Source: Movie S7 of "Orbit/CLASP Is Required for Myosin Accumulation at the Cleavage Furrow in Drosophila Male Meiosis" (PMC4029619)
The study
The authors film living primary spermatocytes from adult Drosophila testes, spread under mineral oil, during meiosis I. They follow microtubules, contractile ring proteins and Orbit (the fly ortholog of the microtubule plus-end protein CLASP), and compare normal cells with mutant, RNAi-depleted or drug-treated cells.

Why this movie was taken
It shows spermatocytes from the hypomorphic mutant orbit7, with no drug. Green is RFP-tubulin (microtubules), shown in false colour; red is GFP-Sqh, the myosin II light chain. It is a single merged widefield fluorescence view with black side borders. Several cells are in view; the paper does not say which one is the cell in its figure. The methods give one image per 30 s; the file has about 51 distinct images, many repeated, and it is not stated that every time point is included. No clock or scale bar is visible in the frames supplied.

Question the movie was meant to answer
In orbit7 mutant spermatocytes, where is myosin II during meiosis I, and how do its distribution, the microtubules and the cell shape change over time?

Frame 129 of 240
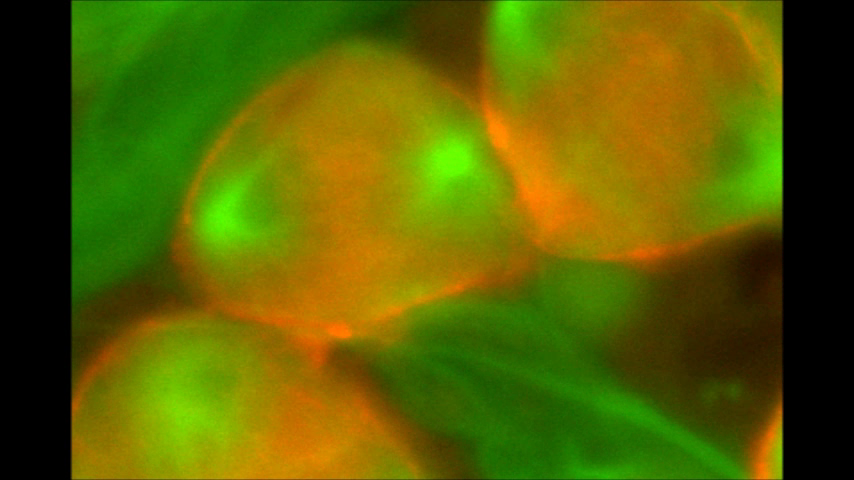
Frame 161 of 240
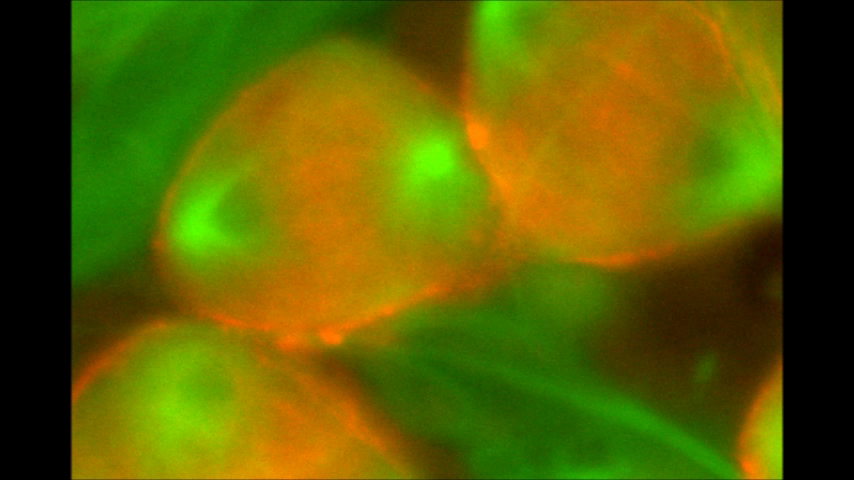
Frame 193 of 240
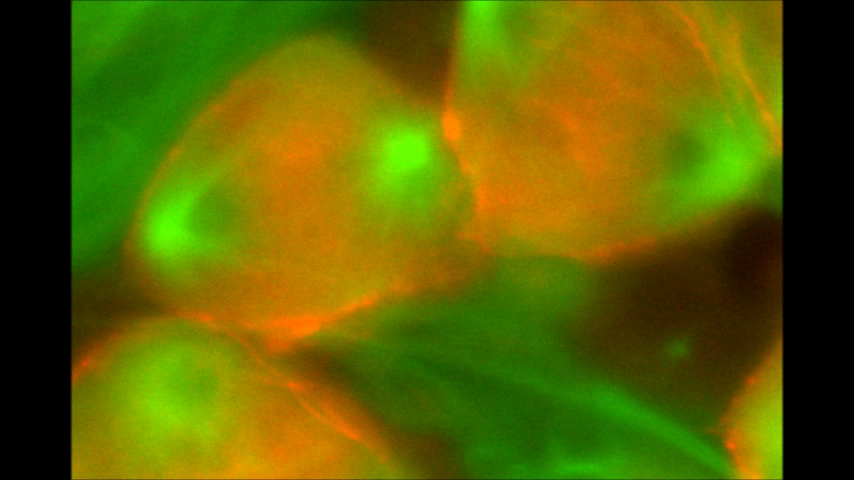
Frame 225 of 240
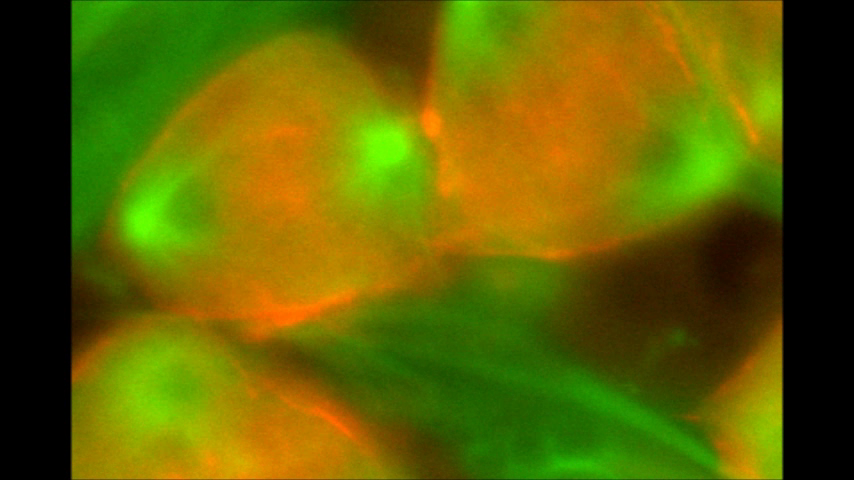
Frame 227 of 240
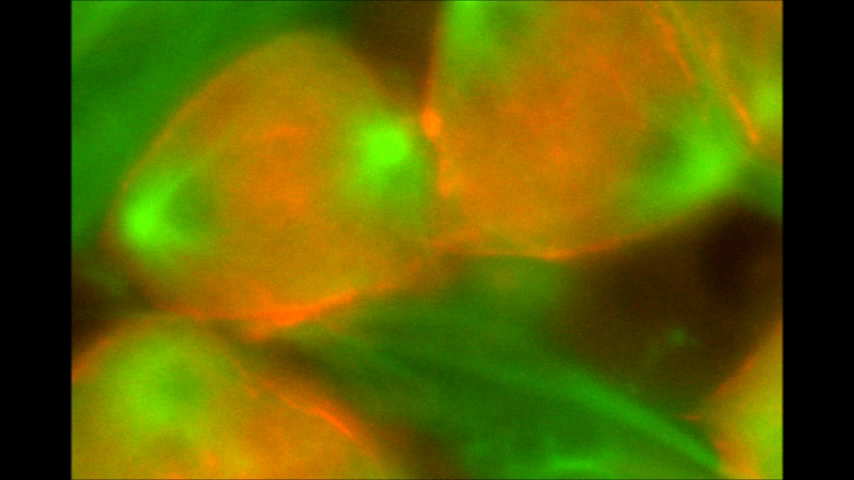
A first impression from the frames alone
Neighbour's myosin forms separate strands rather than one ring. Seen: as the broad Sqh patch on the contact side fades, thin Sqh streaks appear across the neighbour's interior (clearest at frames 149-168). Two or more roughly parallel, beaded Sqh lines also run along its far flank (clear from about frame 181). The far flank lies roughly across the inter-aster axis from the earlier patch, so this cell may have myosin on both sides of its equator without a furrow. Inference: the streaks could be a contractile band in face view, with filaments recruited but not bundled. That defect (bundling) would differ from one-sided recruitment. Alternatives are surface folds, or the double cortex of a contact with a cell outside the field.

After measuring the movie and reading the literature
Myosin lines are probably cell edges, not ring
In one fly sperm-forming cell with reduced Orbit function, bright paired myosin lines and faint inner streaks are visible, but none of the 13 streak segments measured runs across the cell as a ring should and the bright lines run beside a neighbouring cell towards one pole, so they are more likely touching cell edges and internal layers than a broken-up division ring, although this was not tested with a membrane marker.

The decisive tests cannot be run on this movie: there is no membrane marker, z-stack or phase image of this cell, and its far equator is out of the field. Everything below concerns one cell in one movie.

The question is whether the upper neighbour builds its contractile ring as loose myosin strands. The file holds 15 different images, eight in the stated range. Two sharp, partly beaded Sqh lines on the far flank are real: 33-53 grey levels above their surroundings on most rows sampled, matching from image to image at 0.43-0.70. The interior streaks are weaker, matching no better than the main cell's interior (0.19-0.47), though their texture drifts with the cell. The contact patch does not truly fade: red just inside the contact stays at 207-222 while the interior brightens.

A ring seen face-on should cross the line between the asters. Of 13 interior segments from six images, 13 lie within 45 degrees of the spindle axis (median 20) and none near the ring direction. Against this count: the segments are not independent, two are oblique, and I have no null distribution from control cells. The flank lines extend from just past mid-cell (0.55) to the right pole (1.01), so they are not a band on the equator, although the inner one starts close to it.

Cytoplasm and then a separate aster of a third cell appear immediately outside the outer line, which ends at the corner where the two cells meet the dark gap. Tubulin lines run alongside. I infer two cortices at an inclined contact; the roughly 30-pixel, non-dark gap is a weakness of that reading. Bright contact cortex also appears in two of four other movies, control S3 and Pav-depleted S4.

For the streaks, the paper's second orbit7 cell, which does make a ring, shows lengthwise Sqh streaks with lengthwise layers in the matching phase image; control and Rho1-depleted panels show similar layering. This is a comparison by eye. I infer that cytoplasmic myosin outlines spindle-parallel layers; the cause is untested.

The paper does not mention the strands in the passages read, and Fig. 3C crops this neighbour to its contact edge. The nearest opened result is fragmented or patchy myosin at the equator after loss of GOLPH3; one-sided or disconnected myosin is reported after loss of Lamin or COPII. An unbundled band is not excluded, but I put it near 6%. A z-stack with a membrane marker would settle it.

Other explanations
(a) Face-on unbundled contractile band (first reader): ~7%. For: no furrow; inner line beaded and starting near the equator; the paper reports failed or collapsed rings in orbit7. Against: 0 of 13 segments near the ring direction; flank lines run to the pole (0.55-1.01); no link between the flanks is seen. A disordered network need not run across the axis, so angle alone does not exclude it.
(b) Folds or ruffles for the flank lines: ~15%. For: beading, slight branching, non-dark gap. Against: a third cell lies just outside.
(c) Noise for individual faint streaks: ~25%. For: match 0.19-0.47, no better than the main cell interior. Against: texture moves with the cell rather than staying fixed.
(d) Tubulin bleed-through: <5%. The tubulin line crossing the interior at f113-193, roughly across the axis, has no red counterpart. That line itself shifts relative to the cell and I have not explained it.
(e) Early broad cortical Sqh recruitment, as the paper describes, on a contact flank: compatible with (1).

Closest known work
Nearest opened: PMC4006750 (GOLPH3, passages read): same cell type; myosin heavy chain in patches (60%) or unconstricted fragmented rings (30%) at the equator, n=120 fixed cells; Sqh-GFP fails to concentrate in 8 of 8 live cells. Same idea of an unconsolidated ring; differs in gene and in being at the equator. What would be left as new is orbit7 strands on both flanks, which is not established here.
PMC4029619 (source, passages and figures opened): same mutant and probe; failed or collapsed ring, no strands described.
PMC5004606 (Lamin, passages opened): disconnected myosin foci along one cell edge in a Lam-depleted cell; 27 of 42 with abnormal MLC; also describes the membranous spindle envelope.
PMC11050551 (COPII/Sar1, passages opened): ring components left on one side of the furrow.
PMC5673306 (search abstract only, not opened): randomly oriented equatorial network before alignment in human cells.

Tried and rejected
A check orientation averages used a swapped angle convention and had low coherence (0.05-0.20): discarded, replaced by ridge segments checked on synthetic lines. A check failed on an unsupported argument. Long segments at the top border and two merged with it (f161, f193) are edge artefacts, excluded. Not done: a null for segment angles in control interiors, a quantitative streak count in controls (scale, gain and focus differ), and conversion to minutes (15 images, spacing unstated).

